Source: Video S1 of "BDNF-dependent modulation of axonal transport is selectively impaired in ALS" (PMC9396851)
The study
The authors film axonal transport of signalling endosomes in motor axons of live, anaesthetised mice. They compare axons supplying fast and slow leg muscles, in wild-type and SOD1 G93A (ALS model) mice, with and without the growth factor BDNF.

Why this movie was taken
It illustrates the imaging and tracking method. A fluorescent, non-toxic tetanus toxin binding fragment (HCT-555) was injected into a leg muscle; 4–8 h later the exposed sciatic nerve was imaged by confocal microscopy. White spots are HCT-555-positive signalling endosomes, in at least three axons. The same field appears in four stacked panels: A, without overlay; B, automatic TrackMate spot detection (purple circles); C, the step where selected endosomes are manually linked across frames; D, not described in the text, with coloured track lines in its last frame. Genotype, muscle and treatment are not stated for this movie; the text cites it with wild-type data. Imaging was every 0.3–0.4 s; playback rate is not given. Scale bar 5 µm.

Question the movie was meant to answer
How do individual endosomes move along the axons, in which direction and how steadily, and can they be followed from frame to frame?

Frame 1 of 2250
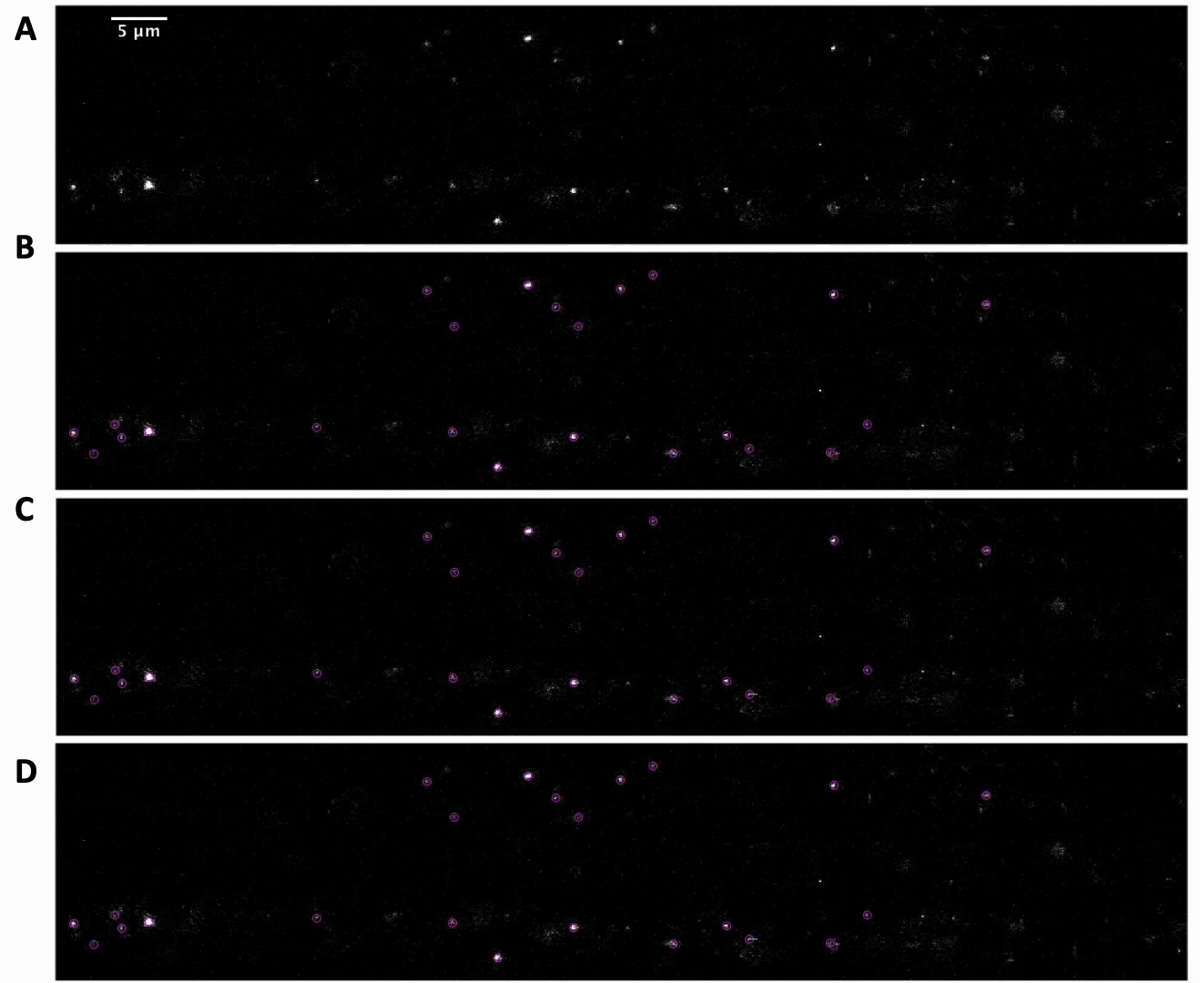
Motor axons in the sciatic nerve of a live mouse are carrying signalling endosomes between the leg muscle and the spinal cord, where their cell bodies lie. From other work, motor terminals at the neuromuscular junction internalise HCT into endosomes that can also carry neurotrophin receptors such as TrkB and p75NTR. Cytoplasmic dynein then pulls these endosomes along microtubules toward the cell body, delivering survival and growth signals from the muscle. Each HCT-555 spot therefore reports an endosome loaded at the terminal. The movie asks how individual endosomes travel, in which direction and how steadily.

Hours after injection, the cargo has already reached the nerve: about twenty detected endosomes are scattered along roughly 100 µm, mostly in an upper and a lower band with a nearly empty strip between them. The axon membranes are unlabelled, so only the cargo outlines their course, and the boundaries of the three or more axons cannot be drawn here. The endosomes are sparse and mostly well separated, which should help linking between frames. A few are much brighter, probably because they hold more HCT or lie closer to focus; hazy patches may be out-of-focus cargo. One frame cannot separate moving from paused endosomes or reveal which way the cell body lies.

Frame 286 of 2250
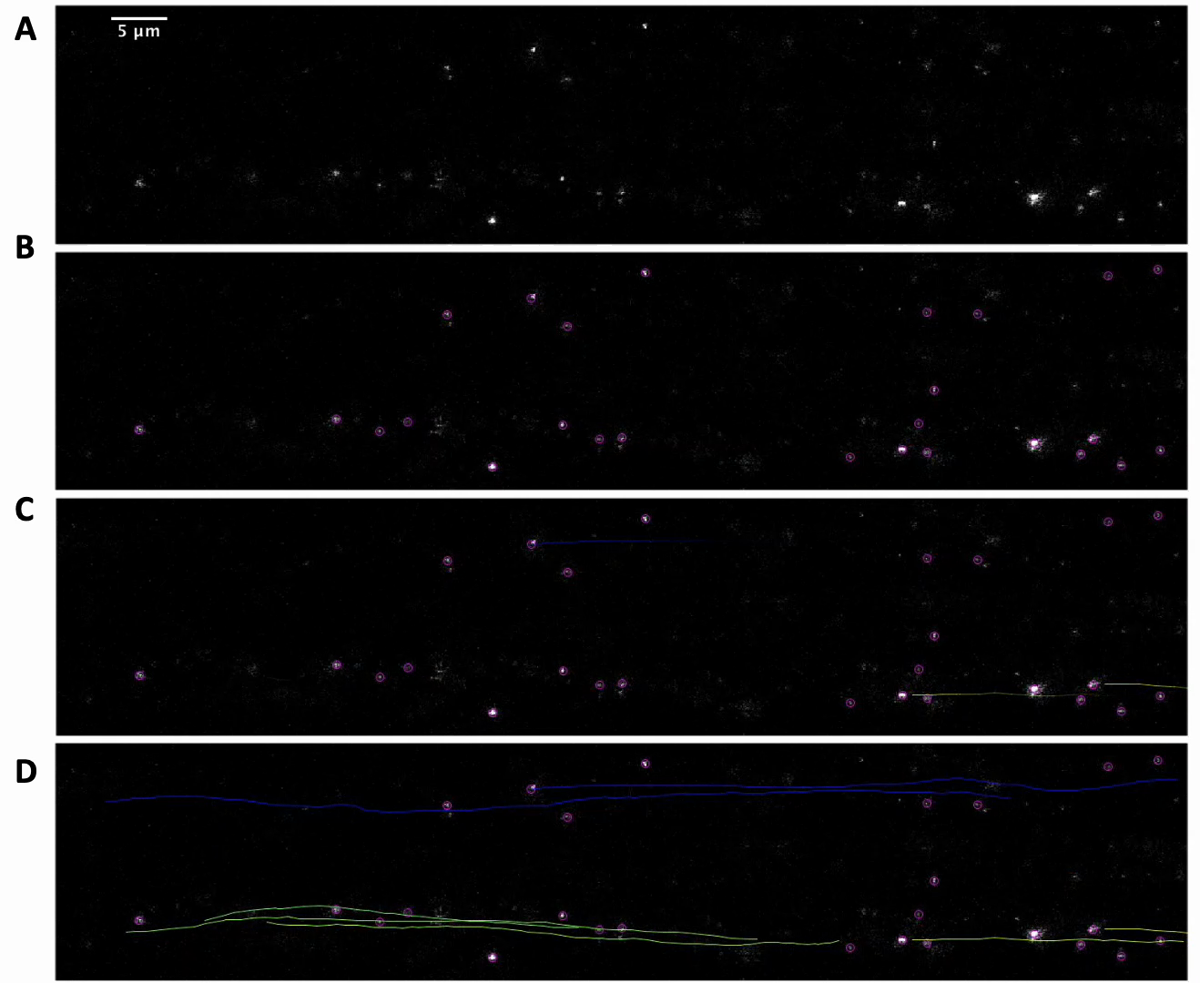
Signalling endosomes are running along the axons mainly in one direction: every linked endosome has travelled toward the same end of the field. HCT loads at the muscle terminals, so this is probably the retrograde route to the cell body, which fits dynein-driven transport, although the frames do not show the motor. One endosome in the upper band covers about 75 µm without reversing, slowing to about half its pace near the end, and a later one follows a nearly matching curve, probably along the same axon's microtubules.

Speed differs between cargoes. A lower-band endosome advances at roughly two-thirds of the upper one's average rate, while a neighbour initially pulls well ahead of it. Perhaps they differ in active motor number or in short pauses. One faint, unlinked lower-band endosome, parked until late in the interval, has just begun to creep the other way and is now about 2 µm nearer the presumed muscle end, while the fixed spots beside it stay put. Two bright spots, one per band, barely move, so they may be stalled or anchored cargo. A very bright body has also entered from the presumed muscle-side end; it may be a large endosome or a cluster. Only selected endosomes are linked, so these tracks underrepresent stationary and backward cargo.

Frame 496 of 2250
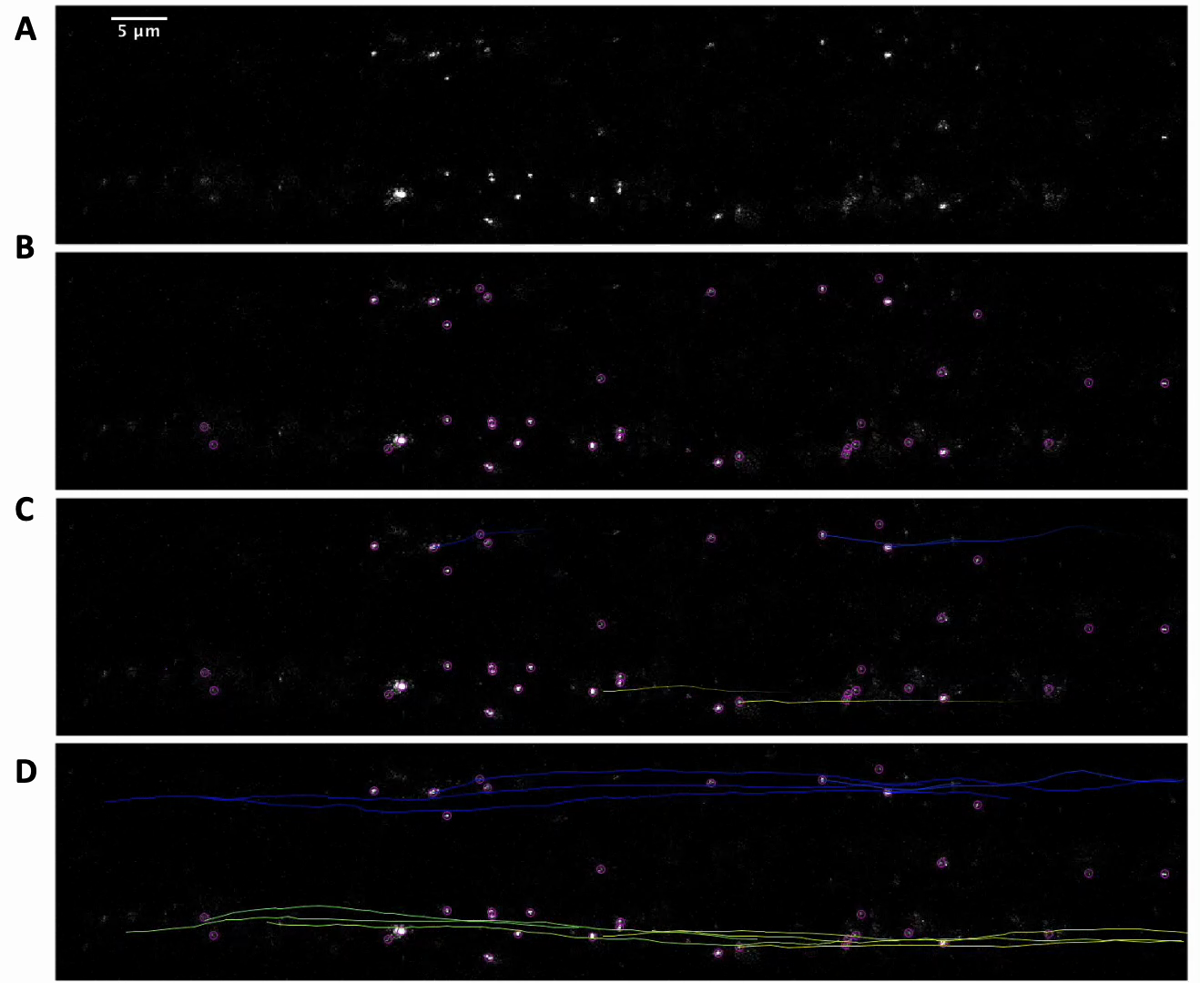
Endosome transport stays mostly one-way, but one cargo runs against it and the rest keep a varying pace. The faint lower-band endosome that had begun to creep backward covers about 6 µm more toward the presumed muscle end, at roughly a quarter of the fast runners' pace, then parks for the rest of the interval. Oncoming cargo passes it and the bright fixed spot nearby stays put, so it is really moving, perhaps pulled by a kinesin; in other in vivo work some HCT endosomes also travel anterogradely [PMC7116510].

One linked lower-band endosome advances, nearly stalls for about a third of the interval, then runs on in its original direction; while it lags, the very bright body overtakes it. The cargo behind it roughly doubles its pace, and a linked upper-band endosome slows and then recovers. Such changes probably reflect dynein detaching and re-engaging, shifts in active motor number, or obstacles and microtubule ends, none of which is visible here.

The bright body covers about 55 µm with only brief slowdowns, so a heavy HCT load or clustering does not prevent sustained transport. Overtaking suggests parallel microtubules, or overlapping axons. The upper-band fixed spot fades from detection, having departed or left focus.

Several endosomes also travel singly along the formerly sparse middle strip, probably a third axon, and fresh cargo keeps entering.

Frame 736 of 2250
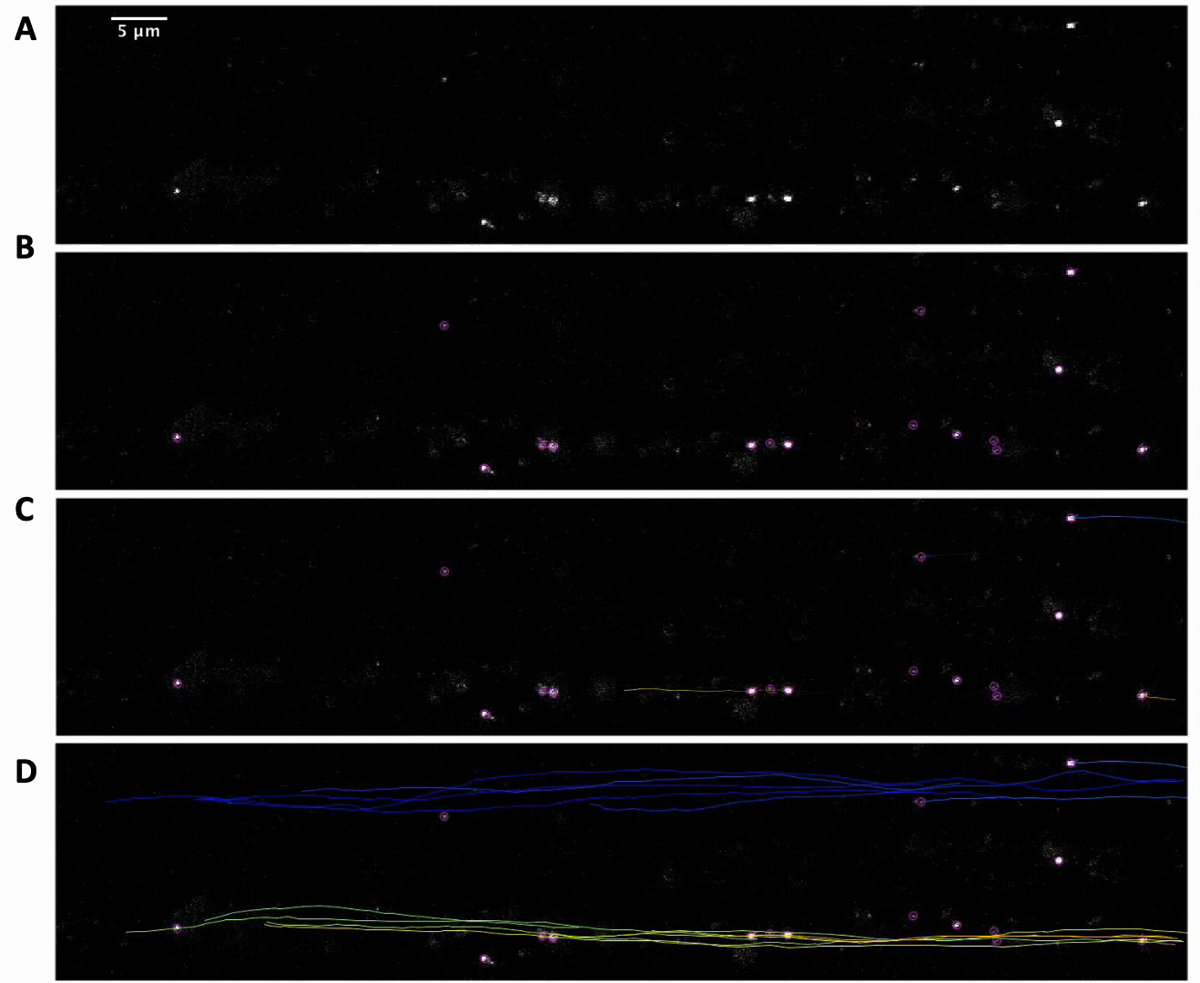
Endosome traffic thins, probably because delivery from the muscle terminals comes in uneven pulses. Detected endosomes fall to about half, and the upper band almost empties as its moving cargoes leave toward the presumed cell-body end. Lost focus or bleaching is an unlikely cause: the stationary lower-band spot stays bright, and bright new endosomes enter the upper and middle strips.

The remaining cargoes show stop-and-go movement without clear reversals. One linked lower-band endosome stalls, runs about 10 µm, then stalls again. An upper-band newcomer advances about 10 µm per sampled step, then only about 1 µm. The very bright body pauses too: it creeps less than 2 µm for about ten captured images, then runs on and exits. Linked upper-band cargo keeps running during that halt, so the pauses seem local to each endosome rather than a nerve-wide stop, fitting brief motor disengagement or a microtubule obstacle. Resuming in the same direction suggests that retrograde pull dominates, though motors are unlabelled. A faint upper-band spot also stays fixed while others pass.

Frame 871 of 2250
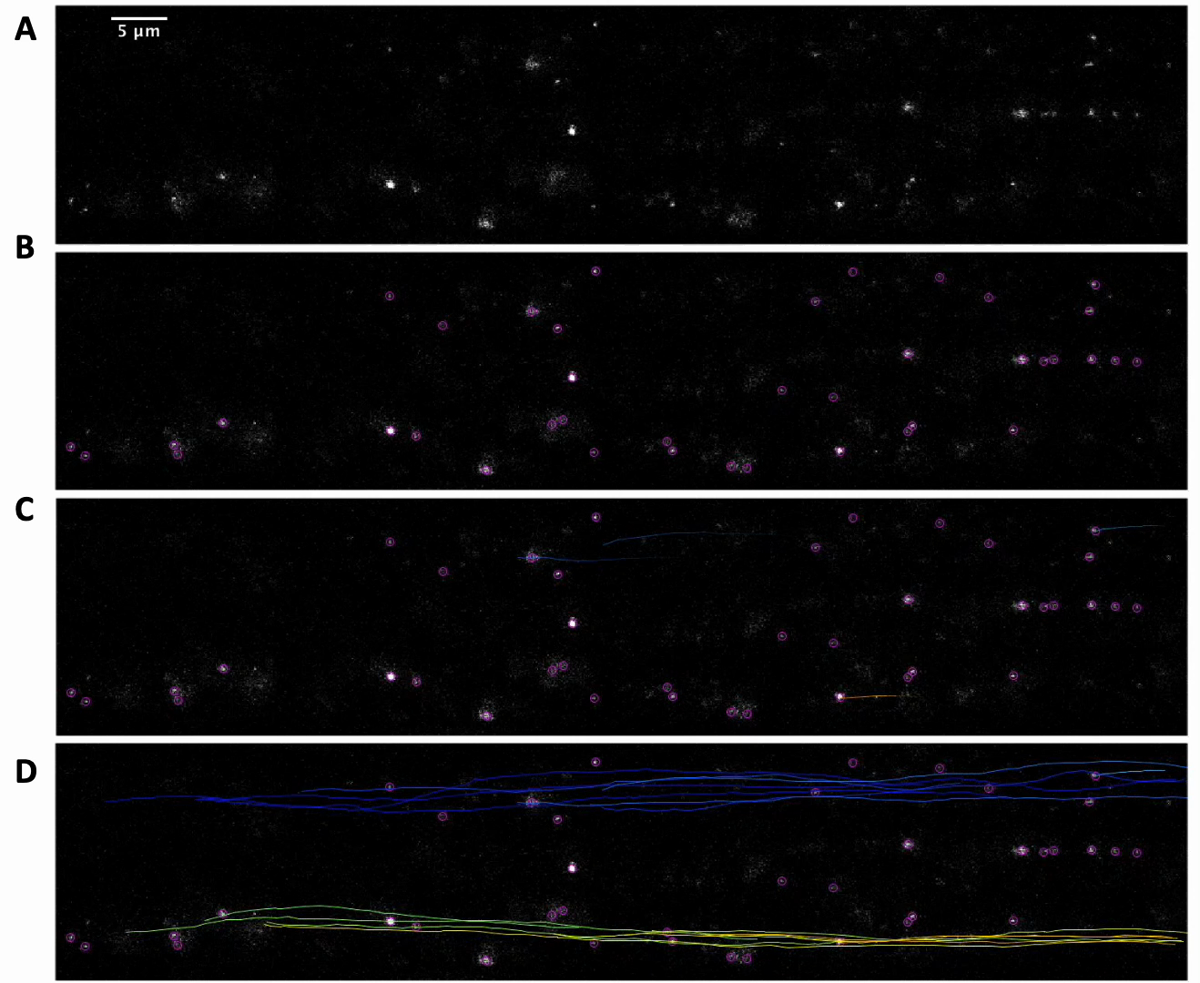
The muscle side sends a new group of signalling endosomes along the middle strip, where one bright cargo is followed by a loose file of about six more. Close spacing along one line fits cargoes sharing an axon, perhaps even neighbouring microtubules, and suggests uneven delivery from the terminals. Several are already advancing there before the whole recording abruptly brightens about twofold, just before this frame, with no shift in the cargo. That step is a recording or display change: detections nearly double at once in the whole field, so the jump in number says little about traffic.

Pace remains particular to each endosome. An earlier middle-strip cargo and a linked upper-band one run about 40 µm, nearly abreast for much of the way, with no long halt. Meanwhile the linked lower-band endosome slows from about 8 to 1 µm per sampled step, then picks up to about 4 in the same direction. Farther along that band, a bright endosome stays parked late on. Partial motor disengagement or a local obstacle could explain both, but neither is visible. No clear reversals appear, and the two fixed spots hold position, so the field has not shifted.

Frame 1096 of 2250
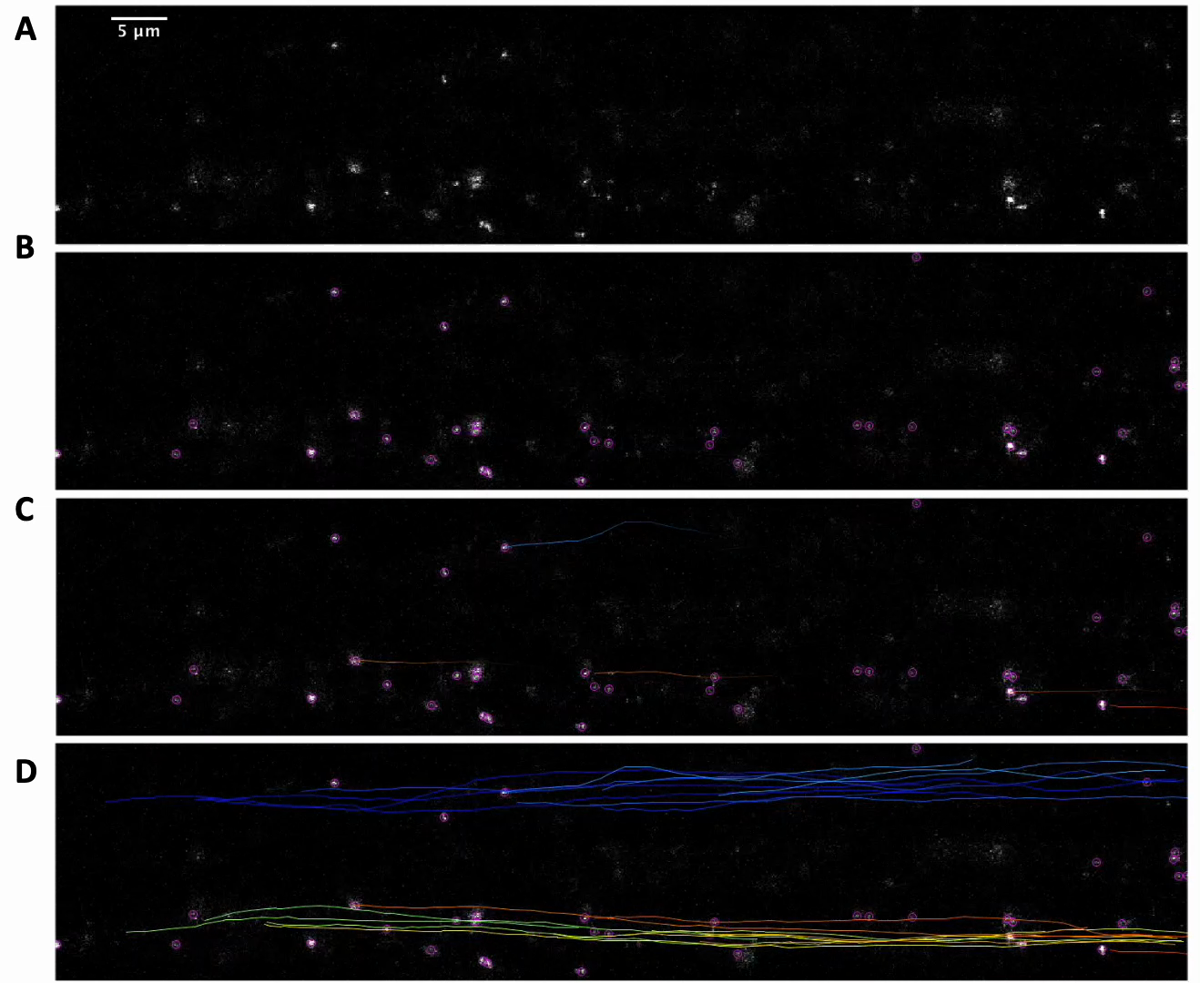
Signalling endosome delivery shifts to the lower band, where cargoes keep arriving from the presumed muscle side, but one large, hazy body there briefly goes the other way. After sitting still for much of the interval it moves about 3.5 µm toward the presumed muscle end within roughly eight captured images, turns, and is back at its starting place about five images later. A bright endosome less than 2 µm to its side passes in the usual direction and a neighbouring spot stays fixed, so the nerve did not shift. Opposing motors taking turns, or recoil on a tether, could produce this; neither is labelled.

Ordinary runners keep their own pace. The endosome linked earlier advances about 18 µm with one short hold before its link ends. A newcomer runs about 48 µm at roughly 1.2 µm per captured image, then slows to less than half that; the next covers about 46 µm at about 1 µm per image. Both run 1–2 µm to the side of older tracks, so they probably use other microtubules or a neighbouring axon. Two more enter late, and the first of them nearly halts.

One upper-band endosome holds and then runs on; another shifts sideways mid-run, perhaps by switching microtubules or following a bend. The middle-strip file dims within the field, so focus loss is likelier than arrest. The fixed spots stay put.

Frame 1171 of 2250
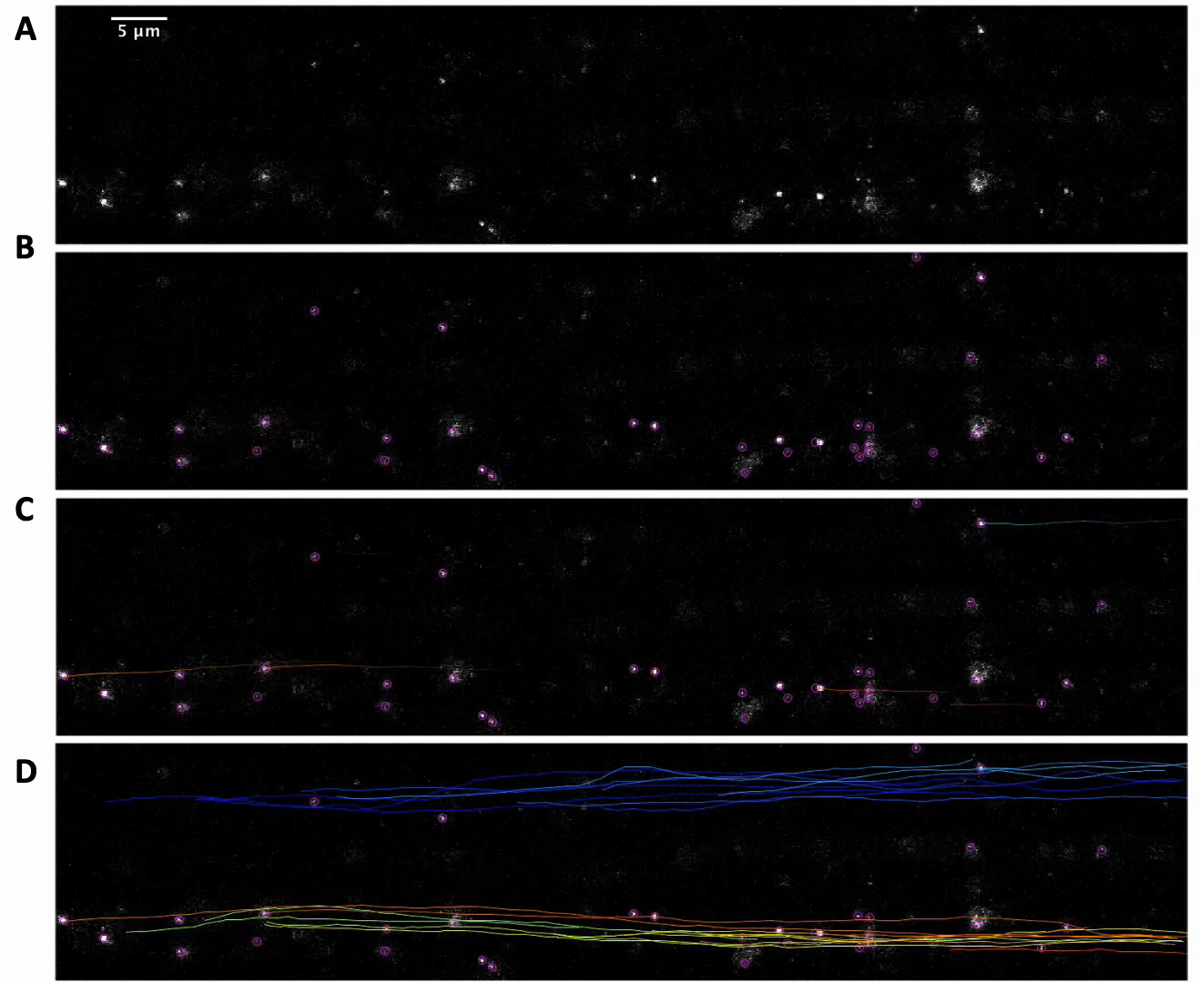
Signalling endosomes keep their one-way course, but some neighbours now change pace together. The first of the late lower-band newcomers travels with a companion only 1–3 µm away. Both slow to about 2 µm or less per sampled step, run 5–7 µm, then nearly stall. Their closeness suggests a shared microtubule or local obstacle, neither of which is visible, so not every pause need be private to one cargo. Sampling is finer here, so these steps cannot be compared directly with earlier ones.

A bright endosome entering the upper band advances 5–6 µm per step, then about 1 µm. Meanwhile the leading linked cargo in the lower band creeps, picks up to 4–7 µm per step and reaches the presumed cell-body end. It and others keep moving as the pair and upper endosome slow, which argues against axonal transport failing throughout the field.

The second late newcomer dims and its link ends, more likely through focus loss than arrest. Fixed spots hold position, including two faint ones that the pair passes.

